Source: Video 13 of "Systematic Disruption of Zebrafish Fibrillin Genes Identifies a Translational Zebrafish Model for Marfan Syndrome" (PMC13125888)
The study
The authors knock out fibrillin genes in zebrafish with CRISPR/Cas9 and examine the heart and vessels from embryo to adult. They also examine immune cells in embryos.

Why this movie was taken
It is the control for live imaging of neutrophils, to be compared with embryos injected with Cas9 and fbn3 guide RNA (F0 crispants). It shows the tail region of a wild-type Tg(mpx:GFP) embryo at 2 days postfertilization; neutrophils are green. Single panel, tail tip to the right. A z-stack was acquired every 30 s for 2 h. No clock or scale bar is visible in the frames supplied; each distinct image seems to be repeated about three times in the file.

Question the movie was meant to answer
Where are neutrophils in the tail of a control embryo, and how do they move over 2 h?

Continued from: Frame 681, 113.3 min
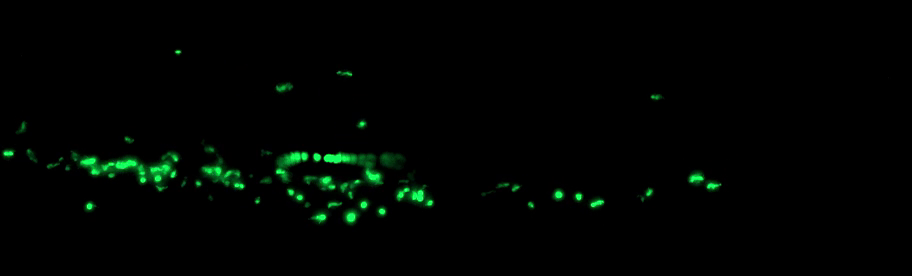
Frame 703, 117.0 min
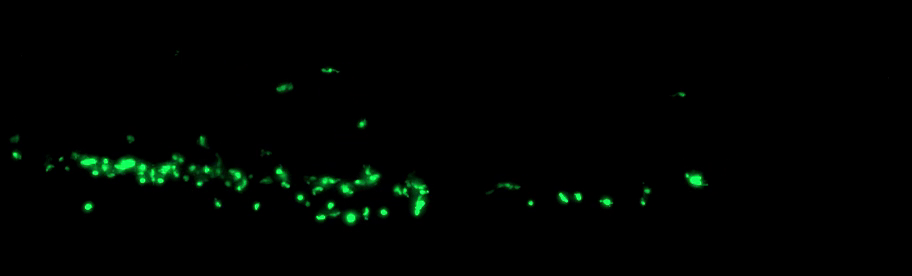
A fast-moving neutrophil probably stops at the niche's tailward end. The crowded dorsal row is gone by 114.0 min, when a bright body lies well dorsal of the band; 30 s later an elongated body lies trunkward of it, and at 115.0 min it has lengthened and shifted slightly ventrally. By 115.2 to 115.5 min it is gone, and an extra elongated bright cell lies ventrally among the band's tailward group, whose signal rises by about as much as the dorsal body carried. One cell draining down an intersegmental vein and adhering fits best, though local rearrangement contributes: that group has drawn into a long dorsoventral body by 117.0 min.

Crawling continues. A rounded ventral cell moves dorsally, stretching against the band's underside by 115.2 min. Its curved neighbour gathers at its trunkward end and rounds up, while another rounded cell elongates and edges ventrally.

In the dense cluster, the bright body persists and compacts, so it was no passing cell. The two most tailward neutrophils merge in outline by 117.0 min, a renewed contact without recruitment. Isolated dorsal cells still move in opposing directions.

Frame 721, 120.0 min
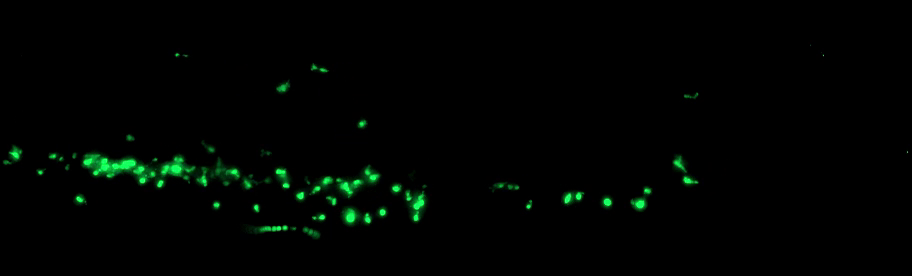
The control neutrophils end as they began: most stay in or near the niche, a few crawl between sites, and others pass quickly. The cell that stopped at the niche's tailward end probably moves on. At 117.5 min a bright, nearly merged row runs trunkward from its place, and 30 s later the signal gained there at 115 min is lost, so the stop lasted about two minutes. A fainter row appears at 119.5 min on almost the same course, which was also used at 77.5 min, so this is probably a venous channel. A rounded cell at the second row's tailward end remains afterwards, so a row meeting a cell need not mean that cell has detached.

Another row at 120.0 min lies far ventrally on the course used since the first view, as the ventral caudal vein would. A bright rounded body toward the tail tip at 120.0 min sits where a cell stopped at 108 to 110 min, perhaps a favoured stopping site, but no lasting recruitment was seen.

The long dorsoventral body separates into several cells by 118.5 min. The two most tailward neutrophils stretch apart from 118 min. Below the trunkward clusters, a rounded cell extends a process trunkward, then its body follows.

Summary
The tail's neutrophils behave as a reservoir crossed by two kinds of movement. Most stay in a band and ventral group that lie between two fast-transit courses, as the caudal hematopoietic tissue lies between artery and vein; this zone holds about 84 to 88% of the steady signal throughout. Crawling cells round up, extend a process, then pull the body after it, as actin-driven migration would produce, and often turn (31–35, 74–82 min). Much of this crawling, between the ventral group and the band, is redistribution inside the niche. Excursions are fewer and partly temporary: a cell that steps out dorsally at 22–27 min returns by 61 min, one at the trunkward edge leaves at 75–78 min, and others enter the band at 91 and 101–112 min. The dense trunkward cluster repeatedly tightens and loosens (28–45, 74–99 min), so it is a changing gathering. Contacts break up within minutes without becoming swarms, including at the tail tip (47–60, 105–118 min).

The second transport leaves rows of bodies in single views, in roughly a quarter of the 241 time points. Each is probably one neutrophil in blood flow sampled at successive focal planes. Some cells stop on these routes for 1 to 3 min and leave again (70–73, 86.5–88, 107–108, 108–110, 115–117.5 min); one that appeared at 67 min stayed and crawled.

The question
The movie answers this well for pattern and partly for movement. In projection most neutrophils lie in the band, densest toward the trunk, with rounded cells below it, a few at the tail tip and isolated cells far dorsally. The pattern persists for 2 h, with no lasting gathering at any one site. Many cells hold position, some crawl and turn without a common destination, and others pass too fast to follow at 30 s intervals. Vessels are unlabelled and no scale bar is visible, so vessel names rest on the courses and speeds cannot be given. One embryo cannot set the control range, and any fbn3 effect needs matched crispant movies.

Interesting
1. The fast neutrophils map the circulation. Dorsal rows (35.5, 66.5, 76.5, 86, 106.3, 113.3 min) follow one straight line; ventral rows (0, 39, 44.7, 46.5, 66.7, 120 min) share one curved line that rises to the dorsal level near the tail tip. A middle course (77.5, 80, 117.5, 119.5 min) fits the dorsal branch of the caudal vein, which is known to split into dorsal and ventral veins by 42 h (PMC6026200). A chevron-shaped chain at 30 min fits an intersegmental vessel. Confidence: high for recurring routes, moderate for vessel identity. Test: rapid single-plane imaging with a kdrl reporter, then stopping the heart.

2. Circulating neutrophils seem to pause at particular places. Cells stop at one point above the dense cluster (70, 86.5, 107 min), and each disappearance coincides with a body farther dorsal; another site near the tail tip is used at 108 and 120 min. These could be vessel branch points or adhesive endothelium. Confidence: moderate, since cell identity across 30 s is inferred. Test: faster imaging with a vessel reporter and integrin blockade.

3. Cells beyond the dorsal course stay at about five to nine, but several move farther out: two just dorsal to the band at 0 min crawl well away by 45 min. This looks like patrol by cells already outside, without net release. Confidence: moderate, because cells also leave the imaged depth. Test: 3D counts with photoconverted niche cells at different light doses.

4. The dense cluster gathers and disperses, suggesting weak, reversible retention. Confidence: moderate for rearrangement, low for mechanism. Test: track nuclei in 3D with and without Cxcr4 inhibition, then compare fbn3 crispants.

